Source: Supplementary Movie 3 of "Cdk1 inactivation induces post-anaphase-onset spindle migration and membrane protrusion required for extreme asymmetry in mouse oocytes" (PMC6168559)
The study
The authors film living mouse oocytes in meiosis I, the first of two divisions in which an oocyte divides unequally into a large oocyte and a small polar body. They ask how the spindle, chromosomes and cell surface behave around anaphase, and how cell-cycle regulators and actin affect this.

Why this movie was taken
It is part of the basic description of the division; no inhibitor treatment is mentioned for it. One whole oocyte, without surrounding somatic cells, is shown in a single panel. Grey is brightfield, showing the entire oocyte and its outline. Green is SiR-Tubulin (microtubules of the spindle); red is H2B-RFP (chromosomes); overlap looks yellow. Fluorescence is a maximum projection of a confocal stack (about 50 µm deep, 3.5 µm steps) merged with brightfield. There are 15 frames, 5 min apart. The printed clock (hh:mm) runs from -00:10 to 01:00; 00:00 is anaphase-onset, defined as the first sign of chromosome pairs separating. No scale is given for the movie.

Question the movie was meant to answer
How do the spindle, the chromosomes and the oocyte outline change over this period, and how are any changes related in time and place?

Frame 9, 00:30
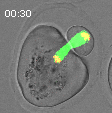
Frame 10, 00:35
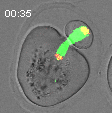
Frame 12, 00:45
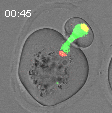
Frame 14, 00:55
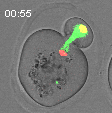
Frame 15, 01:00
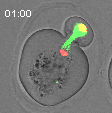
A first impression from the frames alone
The oocyte dismantles its own half-spindle while the polar body keeps its half, across one continuous bridge. Seen: from 00:35 SiR-Tubulin withdraws from the inner H2B-labelled set. Gaps open in the inner half by 00:50 and spread toward the neck by 01:00, while the polar-body half stays dense around its chromosomes. Established: the oocyte must soon build a meiosis II spindle around its retained set, and Cdk1 activity is expected to be regulated around this transition. Inference: the closing neck may separate two cytoplasmic states, or the small polar body may keep stabilisers or concentrate tubulin. The background does not explain why two halves of one symmetric spindle have different fates. The earlier note that a sister oocyte keeps a denser inner half means the degree varies.

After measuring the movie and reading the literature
Egg-side spindle dye fades before polar-body side
In three of three mouse eggs filmed every 5 minutes with one microtubule dye during an unequal division, the spindle half left in the egg faded more than the half in the polar body, but the one egg with a different label did not show this, so it may reflect the dye and not the microtubules.

Two tests that the idea needs did not support it. With a second label, MAP7-GFP, the egg-side half did not fade more: in the one oocyte (0 of 1) outer/inner dense area fell from 1.11 to 0.64 between 00:20 and 00:45. In one near-equal division, Movie 31, both halves lost dye but not equally: one fell to 0.47 of the other by 00:45, and it was the half in the apparently smaller daughter. Neither test is clean. The MAP7 display is thresholded and speckled, and Movie 31's furrow stayed open during most of the loss.

When a mouse oocyte ends meiosis I, one spindle is shared by a large egg and a tiny polar body. The first reader saw the egg's half fade. That is in Movie 3: green coverage of the retained chromosomes drops from 0.93 at 00:30 to 0.03 at 01:00, while the expelled set stays at 0.93 or more; inner green area falls 64%, outer 23%. The green is nearly binary, so the amount must come from elsewhere.

Movies 6 and 25 use the same dye with graded signal. The egg-side sum falls 37% (00:35-01:05) and 52% (00:20-00:50) while the polar-body sum is flat or slightly up, and the ratio passes 2 in both, with either split. Measured from its earlier peak, the polar-body half also falls, by about 20%. So the polar body does not keep everything; it loses less. This holds in 3 of 3 unequal SiR-Tubulin divisions filmed at 5 min, and weakly in Movie 1 at 30 min. I claim nothing beyond these.

What is seen is unequal loss of dye signal. Unequal loss of microtubules is inferred, at 0.45, because SiR-Tubulin is taxane-derived (established knowledge) and could load or stabilise a small cell differently. Any cause, such as the neck, compartment size or Cdk1, is untested. 'Dismantles' is too strong, since a remnant persists and the next spindle arises at that site.

Cortical half-spindles are already 1.27-fold richer in tubulin before anaphase (PMC6063951). What would be new is the later divergence to two-fold. The source paper shows it without comment in Fig 8c and Supplementary Fig 9a, stops its figure of this movie at 00:30, and compares the two labels only for length and midzone width. I found no statement or plot of it there.

The deciding experiment is raw half-spindle intensity with a non-taxane tubulin label, in unequal and completed equal divisions, with photoactivation to measure turnover.

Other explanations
(1) Probe effect, 0.35: SiR-Tubulin is taxane-derived (established knowledge), so a tiny polar body could load more dye or be stabilised by it. For: MAP7-GFP does not repeat; diffuse haze in the polar body. Against: the outer sum does not climb clearly; the inner sum falls. Not tested directly.
(2) Carry-over of an earlier asymmetry, 0.10 as main cause: PMC6063951 reports cortical/central tubulin 1.27 before anaphase. For: initial ratios 1.03-1.3. Against: ratio rises to about 2 only later.
(3) Threshold or imaging depth, 0.05: Movie 3 is near-binary; graded Movies 6 and 25 argue against threshold. Depth attenuation is not excluded for each half.
(4) Chance or local variation between two half-spindles, 0.05: a transient two-fold difference also occurs in near-equal Movie 31. Against: same direction in 3 of 3 unequal SiR divisions.
(5) Different cell-cycle state across the neck: a possible cause within the best explanation; untested.
(6) Folding of the polar-body spindle in projection: can alter outer density, cannot lower the inner sum.

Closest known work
Nearest opened: PMC6063951 (passages): alpha-tubulin-GFP is 1.27-fold denser in the cortical half before anaphase, linked to MTOC clustering. Same: the polar-body side is richer. What is left as new: the further divergence to about two-fold after furrowing, with the egg-side sum falling. PMC7341875 (opened, passages): same group and dye; spindle size and speed, no half-spindle fate found in those passages. PMC6168559: source paper. Abstracts only, not opened: PMC10979585 and PMC5171826 (midbody kinesins), PMC4728387 (cytoplasm sets spindle size), PMC11222656 (tubulin concentration in C. elegans meiosis).

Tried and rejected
Green brightness in Movie 3 as intensity: near-saturated. Automatic neck finding before a neck exists gave cuts at 0.28 or 0.73 of length; those ratios were discarded and only the midpoint split used there. Movie 25 after 00:50 not quantified (spindle rotates and folds). My earlier claim that Movie 31 shows equal fates and that small size suspends loss: withdrawn after a check. MAP7 chromosome coverage (inner 0.46-0.60, outer 0.44-0.56 at 00:20-00:25 and 00:35-00:40; outer higher, 0.91 against 0.55 and 0.85 against 0.73, at 00:30 and 00:45) is mixed. Eight searches of titles and abstracts found no direct match, which is weak evidence of absence.

